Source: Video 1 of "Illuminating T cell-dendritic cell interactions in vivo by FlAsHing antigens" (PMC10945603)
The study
The authors add a short tetracysteine tag to antigenic peptides, so that the peptide fluoresces when it binds the dye FlAsH, and test whether this can be used to follow antigen during contacts between T cells and dendritic cells (DCs).

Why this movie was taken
It is part of the in vivo test in mice. DsRed+ splenic DCs (red) were loaded with tagged ovalbumin peptide (OVA-CACA), treated with FlAsH (green) and injected into the footpad of recipient mice. Two sets of naive CD4+ T cells were injected intravenously: OTII cells, whose receptor recognises this OVA peptide (blue, e450 dye), and polyclonal cells from wild-type mice (magenta, e670 dye). Green over blue can look cyan; red and blue overlap can also look magenta. The popliteal lymph node of the living, anaesthetised mouse was imaged by intravital two-photon microscopy 18 h after transfer. Single panel; printed clock runs from 0:00:00 to 0:59:25 (read as h:min:s). Scale bar 10 µm.

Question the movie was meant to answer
How do the two kinds of T cell move and behave around the DCs, and where is the FlAsH signal over time?

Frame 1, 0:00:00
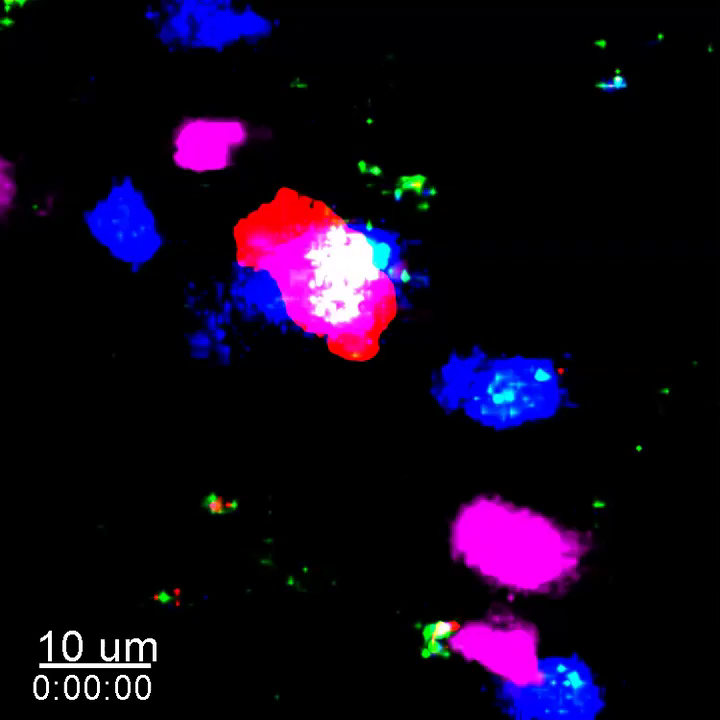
In this lymph node, a dendritic cell (DC) displays OVA peptide on MHC class II to CD4+ T cells. T cells normally crawl through the node and scan DCs; a receptor that recognises the peptide stops the cell and builds a synapse, while other T cells move on. OTII cells can recognise this peptide and nearly all polyclonal cells cannot, so the pair tests whether contact and antigen transfer depend on specificity. In a very similar setting, 14-23 h after T cell transfer, OTII cells formed conjugates lasting at least 20 min with peptide-loaded DCs from the footpad, and polyclonal CD4+ cells formed none (PMC6682365).

Here the DsRed+ DC is already engaged. OTII cells press against opposite flanks, and the FlAsH+ part of its body overlaps e450, so an OTII cell probably lies over or under it, though some of the blue signal elsewhere in the DC may be spectral bleed-through. FlAsH is concentrated in that overlap and reaches the edge of one flanking OTII cell, as expected if antigen gathers at the interface, but peptide stored inside the DC, or already inside the T cell, would look similar.

Two OTII cells away from this DC already carry FlAsH puncta, probably taken up during earlier contacts; others show none. The polyclonal cells lie apart from the DC without evident internal FlAsH, although one abuts a FlAsH+ DsRed+ fragment, possibly DC debris. Motility cannot yet be judged.

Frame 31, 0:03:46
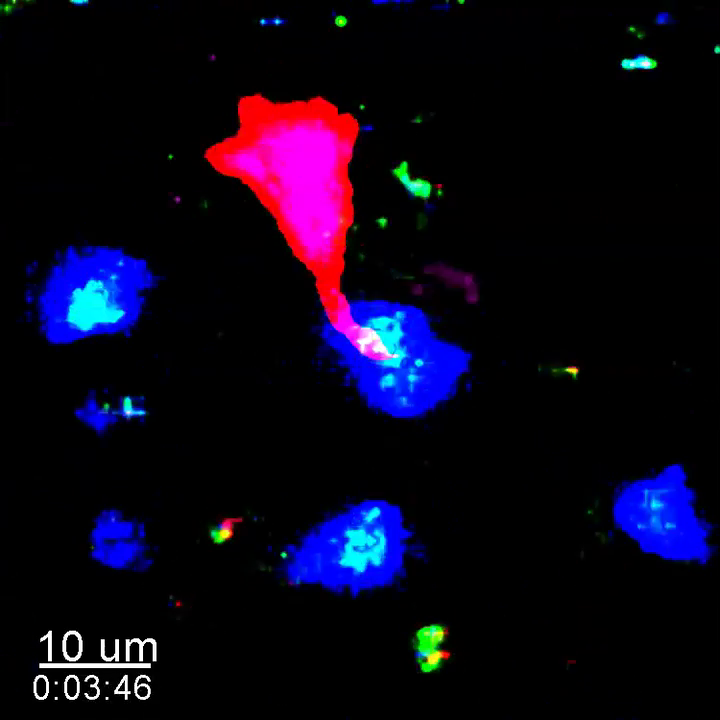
The DC and one OTII cell are holding an antigen-bearing contact while the DC body pulls away. The DsRed+ body starts to draw out by 0:23 and leaves a thin process across the OTII cell. At 2:38 the process breaks from view, leaving a DsRed+ piece on the T cell, but it is continuous again by 3:01, so the gap was probably a link outside the imaged depth. Adhesion at the contact probably resists the pull, and T cell receptor-peptide-MHC binding would favour that.

As the body leaves, FlAsH stays with the OTII cell: signal over the DC falls from about 40 µm² at 0:00 to 14 µm² at 2:15, while patches persist inside the T cell's outline and where the process crosses it. This argues against a store deep in the DC and favours antigen at the interface or already in the T cell. The e450-like tint of the DC body travels with it, so that part is probably bleed-through.

Another FlAsH+ OTII cell crawls about 20 µm, so carrying antigen does not require continued attachment to this DC. One polyclonal cell meets the DC body by about 1 min without evident FlAsH, stays over it until at least 2:38, and later cannot be distinguished; two others leave view.

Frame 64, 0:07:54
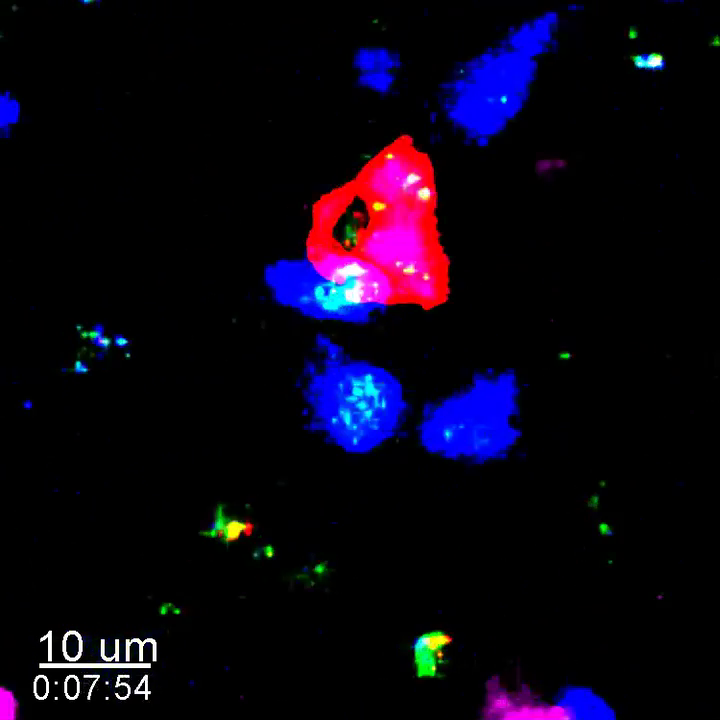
The DC and its OTII partner keep their contact, and the DC now closes in instead of pulling away. FlAsH first brightens where the thin process meets the OTII cell, at about 4:30 to 5:00. The DC body then draws in behind the process and folds round, leaving a broad interface by 7:54. The adhesion therefore held long enough to serve as an anchor, probably through actomyosin contraction in the DC.

The OTII partner spreads into a two-lobed shape at 5:38 and resolves into two FlAsH+ cells by 7:09. One stays on the DC while the other separates, still carrying FlAsH with no visible DsRed. Overlapping cells are likelier than division this early. This fits antigen transfer, but it is unclear which was the original partner.

The DC extends lobes toward FlAsH+ fragments and later shows several puncta over its body, so recapture of debris is possible, as are its own endosomes. Polyclonal cells appear only briefly, away from the DC, without evident FlAsH.

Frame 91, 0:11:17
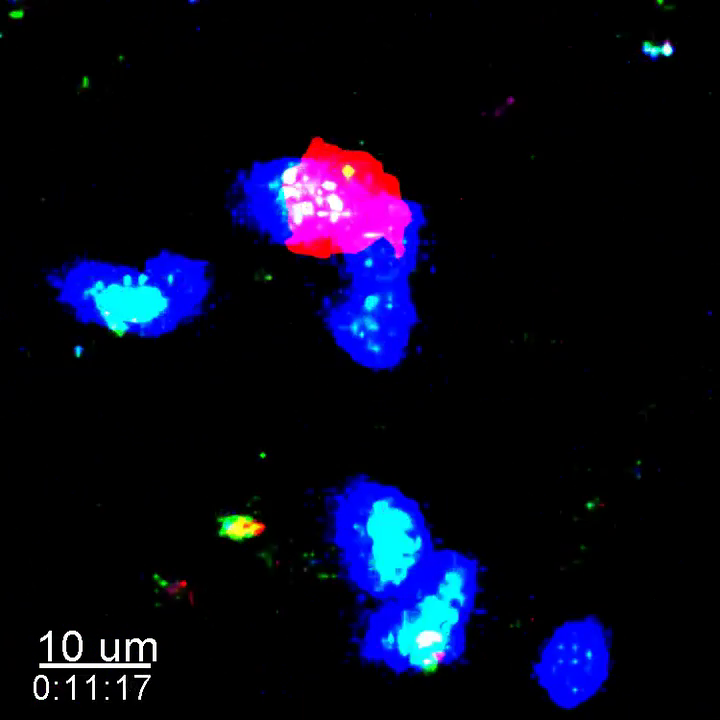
The DC now gathers itself onto its OTII contacts, becoming a small hub. The left-flank OTII partner stays attached while FlAsH patches lie inside its outline and the DC process arches over it. From about 10:09 the DC body rounds up against this cell, and by 11:17 FlAsH puncta crowd their overlap. Contraction may bring DC endosomes toward the synapse, or FlAsH already in the T cell may simply lie under the DC.

Another OTII cell crawls roughly 13 µm in 1.5 minutes to reach the opposite flank by 9:24, and from 10:09 an OTII cell with weak FlAsH joins from below. Arrest on arrival suggests peptide recognition, though these contacts are short so far.

A polyclonal cell overlaps a FlAsH+ DsRed+ fragment at 9:24 but is gone by 10:09, while the fragment remains: a passing touch without evident wholesale uptake. A strongly FlAsH+ OTII cell then settles over that fragment, but it arrived already loaded, so its antigen came from an earlier encounter.

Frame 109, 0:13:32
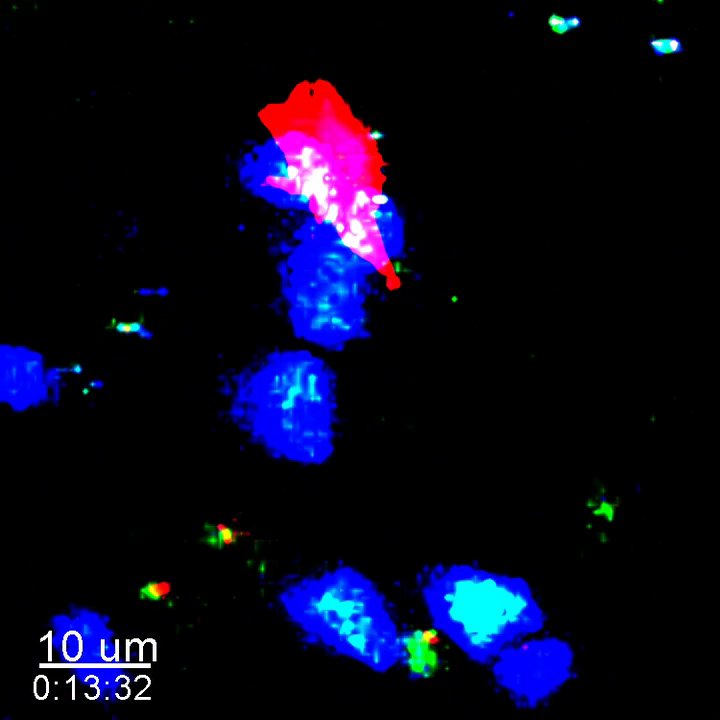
The DC stretches away while staying tethered to its OTII cluster. Its body advances from about 13:10, leaving a tapering process between the lower and opposite-flank OTII cells, with the left-flank cell still attached. The lower OTII cell has now stayed for over three minutes, supporting true arrest, yet its FlAsH remains weak, so sustained contact has not visibly loaded it. FlAsH patches line the DC's T cell side by 13:32, consistent with antigen at or just beneath the contacts, though depth overlap remains possible.

A separate strongly FlAsH+ OTII cell parts from a FlAsH-dim OTII cell by 12:25, then crawls to the lower OTII cell without clearly touching the DC. Its compact FlAsH signal becomes fainter and streaked, probably through reorientation or a depth change.

Farther away, the loaded OTII cell moves off the FlAsH+ DsRed+ fragment, leaving it behind, so that contact did not end in wholesale engulfment. No polyclonal cell body is clearly visible for comparison.

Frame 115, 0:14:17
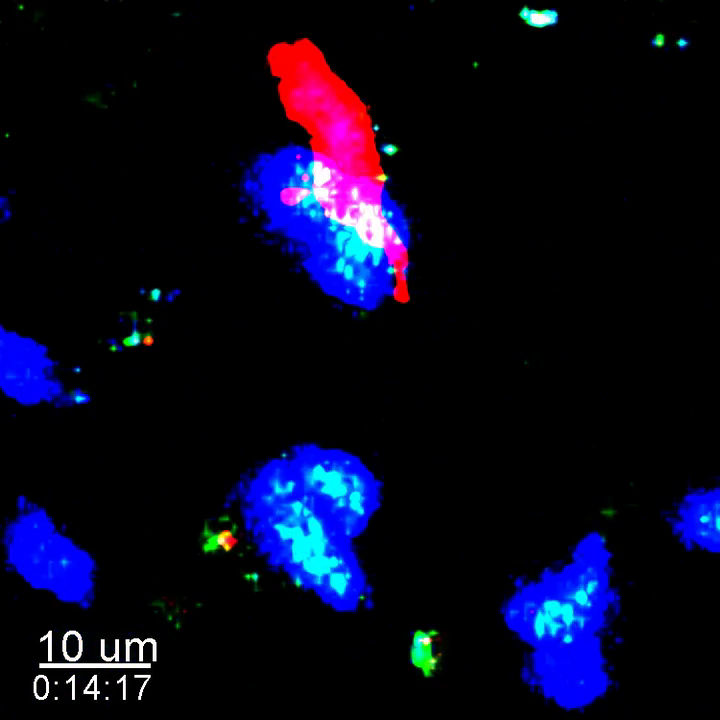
The DC is pulling its body away again, but its OTII cluster moves with it rather than letting go. By 14:17 the DsRed+ body has narrowed and advanced a few micrometres, while the lower OTII cell shifts about 4 µm the same way and packs against the left-flank cell. Adhesion probably transmits the pull, though the T cell could be crawling after the DC. FlAsH stays at the T cell end of the DC, and brighter patches now lie in the lower OTII cell beside this interface. The weak loading I noted may thus be increasing, but overlapping cells could add signal.

The OTII cell that had approached the cluster turns back by 13:55 and meets another FlAsH+ OTII cell by 14:17, as that cell leaves a FlAsH+ DsRed+ fragment behind. A nearly FlAsH-free OTII cell crawls about 8 µm in 45 s, so arrest is local to the DC. No polyclonal cell is evident.

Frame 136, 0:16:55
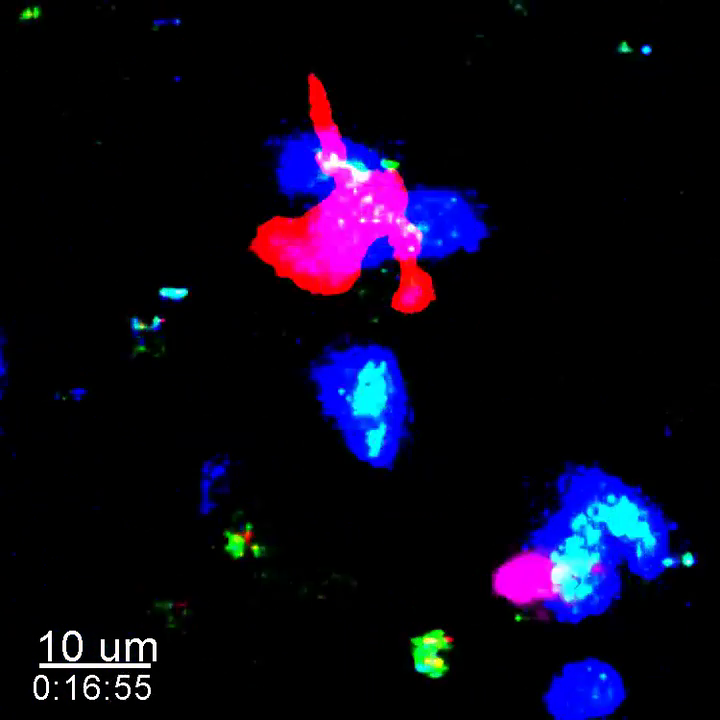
The DC reverses its pull and remodels around its OTII cluster without letting go. Between 14:40 and 15:48 it sends a lobe over the left-flank OTII cell, shortens, and wraps the cluster while FlAsH fills the overlap. It then shifts its body to the far side, leaving two OTII cells on its flanks, one perhaps the former lower cell slid across beneath it. By 16:55 FlAsH is reduced to patches along the DC's upper process and puncta near the other OTII contact. Both OTII cells look weakly loaded outside the overlap, so the increased loading I suggested was probably mostly overlapping signal.

Away from the DC, the loaded OTII pair separates. One crawls about 6 µm toward the DC while still FlAsH+, but has not reached it; its partner fades, probably leaving the imaged depth.

A polyclonal cell arrives and by 16:55 overlaps a loaded OTII cell. Its free body shows no FlAsH, giving no sign of transfer between T cells, though the contact is seconds old.

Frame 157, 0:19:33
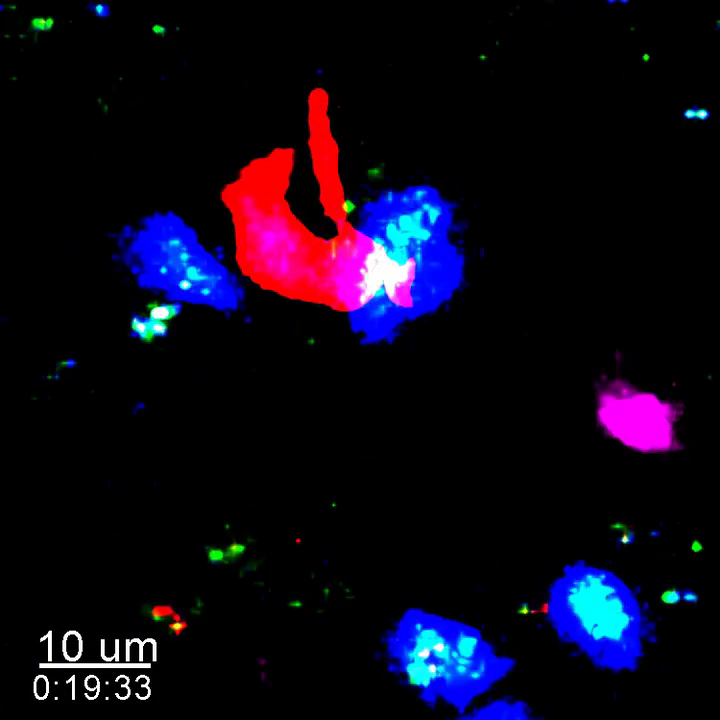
The DC concentrates its antigen-bearing contact on one flank. Its two OTII partners converge there by 18:03, merging in projection, as the DsRed+ body shifts to the opposite side. FlAsH gathers into a compact patch where DC and OTII cells overlap and is still there at 19:33, with more inside the OTII outline beyond DsRed. This fits receptor-driven clustering of peptide-MHC, perhaps with transfer, though stacked cells could add signal. The DC body has now lost most of its e450-like overlap; T cells sliding out from over or under it would do this, but so would weaker bleed-through from a thinner DsRed+ body.

The loaded OTII cell coming from below touches the DC by about 17:40 and slides along it, but has separated by 18:48, still FlAsH+. Specificity therefore permits brief scanning as well as arrest.

The OTII cell I described beside the polyclonal cell was really two overlapping cells. They part by 17:40, and the polyclonal cell is free by 18:03 and leaves without evident FlAsH: contact with loaded T cells did not visibly pass antigen on. One OTII cell then covers a FlAsH+ DsRed+ fragment, so its brighter puncta need not be uptake.

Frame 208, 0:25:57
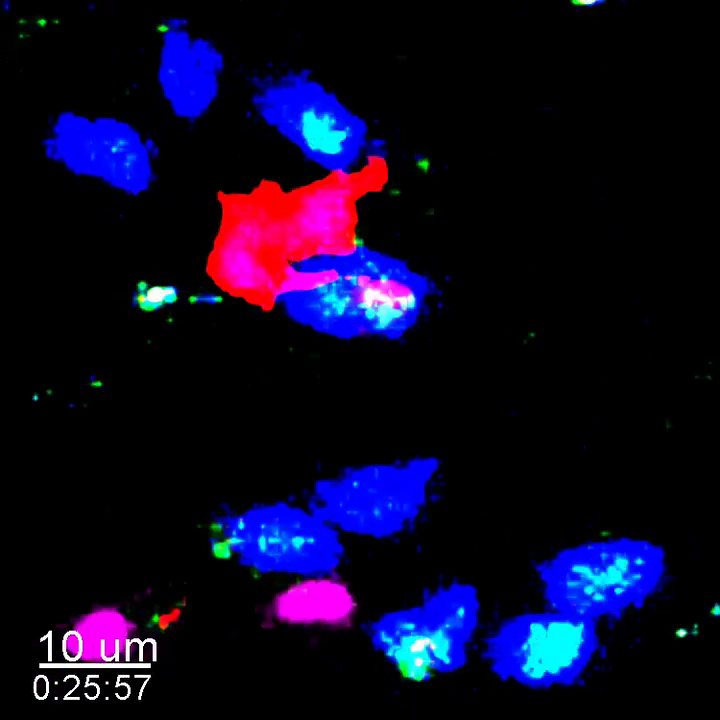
The DC holds one durable OTII contact while probing other T cells with changing arms. It retracts its long process by 20:18, branches by 23:41, then becomes compact, yet one arm always overlaps an OTII partner. That partner was a stack: by 21:26 an OTII cell with no evident FlAsH slides out and crawls off, while another stays. FlAsH here nearly disappears at 23:41 and returns, so its brightness alone is a poor measure of transfer.

The loaded OTII cell that scanned the DC earlier climbs its flank, touches an arm by 21:49 and slips partly beneath the body from 24:27, where FlAsH brightens in their overlap. It emerges at 25:57 with a compact FlAsH patch of about 11 µm². Yet it already showed 5-10 µm² until 22:11 and almost none at 22:34-22:56, so it arrived loaded, and rotation or depth alone can hide its FlAsH. Another OTII cell touches the lower flank for about a minute and a half, then leaves.

A polyclonal cell lies against the OTII partner from 23:19 and is still there at 25:57, when it overlaps the partner's FlAsH and could pass for a detached piece of DC. Its exposed part shows no evident FlAsH. Farther away, the fragment covered at 19:33 lies exposed by 20:18, confirming that those brighter puncta were largely overlap.

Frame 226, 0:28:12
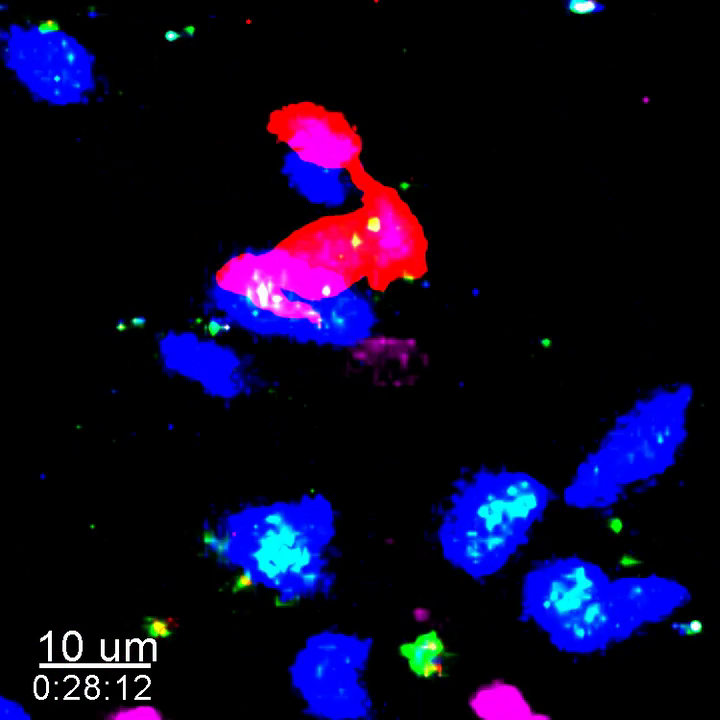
The DC now serves two OTII cells at once, keeping its old partner while wrapping a second. The upper OTII cell, just off the DC, meets it again by 26:19 and lies under its lobe by 26:42; that lobe stretches until only a thin neck joins it to the body at 28:12. FlAsH collects mainly at the older contact, where the DC spreads broadly along the partner, while bright puncta in the DC body suggest antigen-bearing endosomes. The upper cell's compact FlAsH is gone by 26:19, before full overlap, probably from rotation or depth.

The polyclonal cell at the old partner slides out from 26:19 as a dim e670 cell and separates by about 28:12 without evident FlAsH, after roughly four minutes beside a loaded T cell.

Away from the DC, loaded OTII cells jostle and part within about two minutes, still FlAsH+, and one leaves a FlAsH+ DsRed+ fragment behind. An OTII cell with almost no FlAsH crawls about 10 µm toward the DC in 45 s, showing that recruitment continues without prior visible loading.

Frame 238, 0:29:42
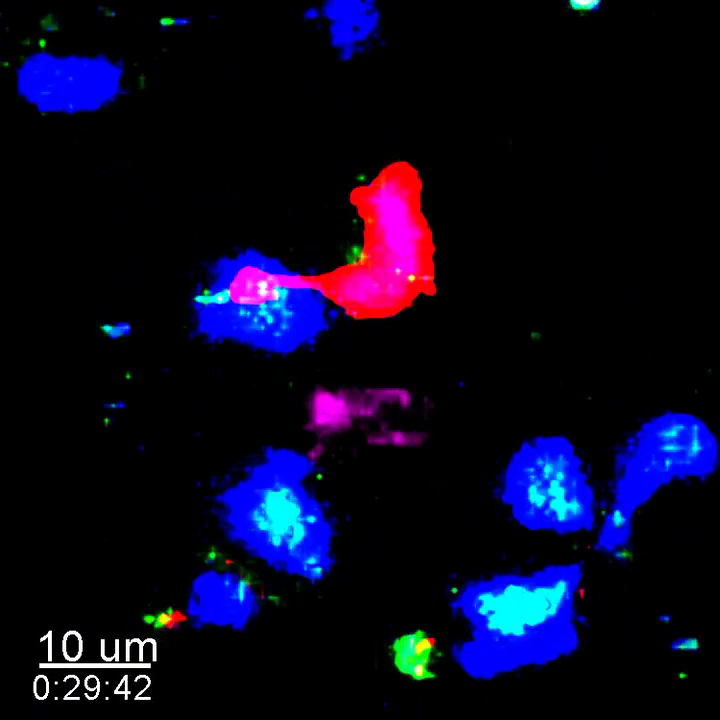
The DC loses its upper OTII contact while the older one holds under pull. The upper OTII cell crawls away by 28:35 with the DC's arm drawn out to a point behind it, and the arm has recoiled by 28:57. This return visit lasted about two and a half minutes, after an earlier one that ended by 25:57, and left no evident FlAsH in the exposed cell, so it looks more like repeated scanning than stable arrest.

At the old partner, the DC's broad lobe narrows to a thin tether ending in a knob on the T cell. FlAsH stays in the knob and the partner beyond it, consistent with antigen held at an adhesive synapse and some already transferred. The tether is intact, so no DC membrane has visibly come away.

A nearly FlAsH-free OTII cell covers a FlAsH+ DsRed+ fragment by 28:57, then leaves it by 29:20 without evident loading: touching antigenic debris does not ensure uptake. Another extends a process whose tip overlaps a FlAsH+ particle by 29:42, perhaps probing it. The dim polyclonal cell drifts farther off, without evident FlAsH.

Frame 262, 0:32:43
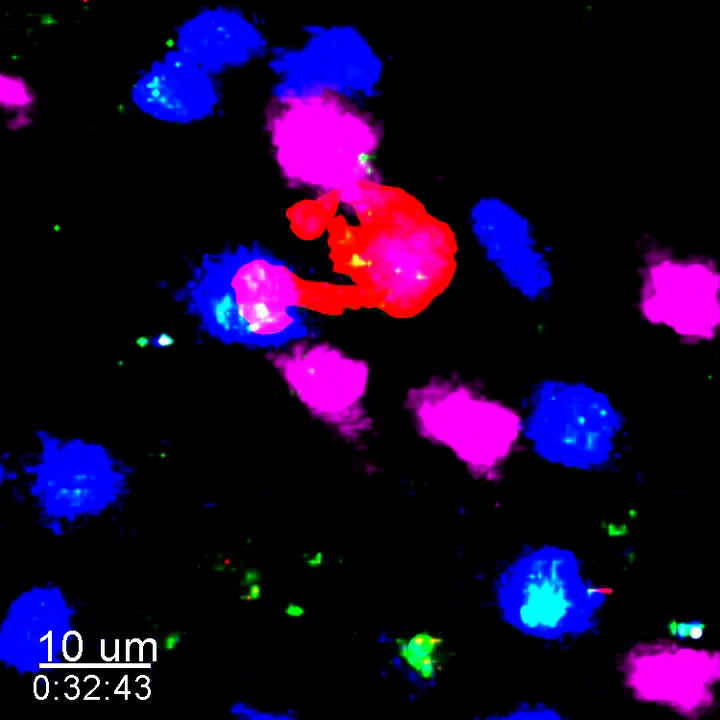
The DC and its OTII partner keep their synapse even as a polyclonal cell pushes through the gap between them, a direct view of specificity. The dim polyclonal cell I had drifting off instead meets a loaded OTII cell by 30:05, reaches the DC's tether by 31:13, and is wedged against both partners until 31:58. A polyclonal cell, most likely the same one, is on the DC's upper side by 32:43, roughly 10 µm on. It has touched the DC for over a minute without arresting; one FlAsH punctum at its edge probably belongs to debris already there.

The tether thickens and its knob broadens by 32:43, with FlAsH in the knob and in the partner beyond, so the DC is probably reinforcing this contact. Its body rounds up, and a short process toward another OTII cell at 31:58 is withdrawn.

A third polyclonal cell shows bright FlAsH puncta only while overlapping a loaded OTII cell at 31:35, and none once clear at 31:58, again arguing against transfer between T cells.

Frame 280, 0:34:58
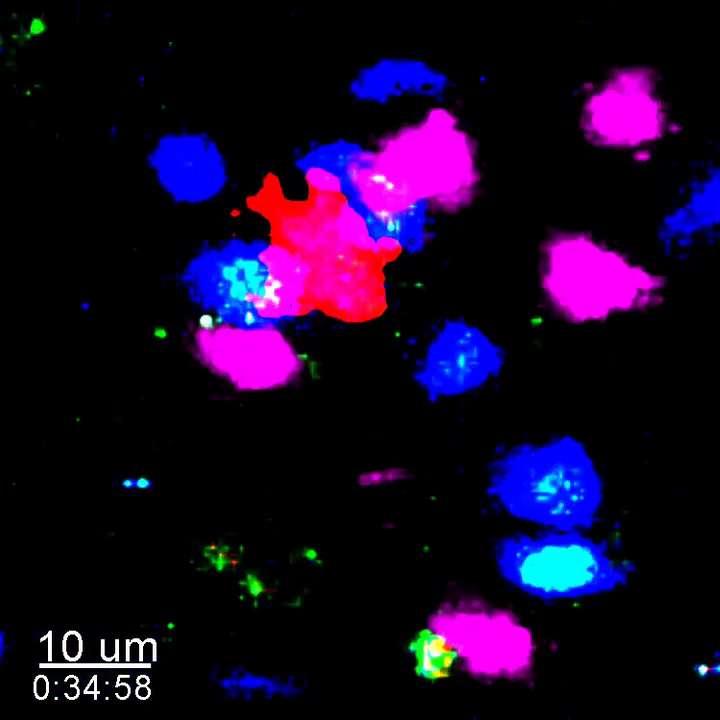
The DC reels itself back to its OTII partner, turning the tether into a broad interface despite heavy polyclonal traffic. Its process shortens within about 20 s, and by 34:58 the body lies against the partner. FlAsH occupies the overlap and stands out in the partner beyond DsRed, supporting some transfer, although its brightness fluctuates. The synapse probably anchors actomyosin-driven shortening.

The upper polyclonal cell releases the DC by 33:28, leaving the FlAsH punctum behind; it was not cargo. Two others meet below, and at least one pushes across the DC-partner junction from 33:28 to 34:13, then slides off by 34:58 without evident FlAsH. The second probably crosses the DC body, but overlap obscures its exit.

An OTII cell already carrying FlAsH reaches the DC's upper flank by 34:13 and stays, too briefly to call arrest. Another crawls about 16 µm toward the DC in 90 s. Farther away, a polyclonal cell touches a FlAsH+ DsRed+ fragment, whose FlAsH stays put.

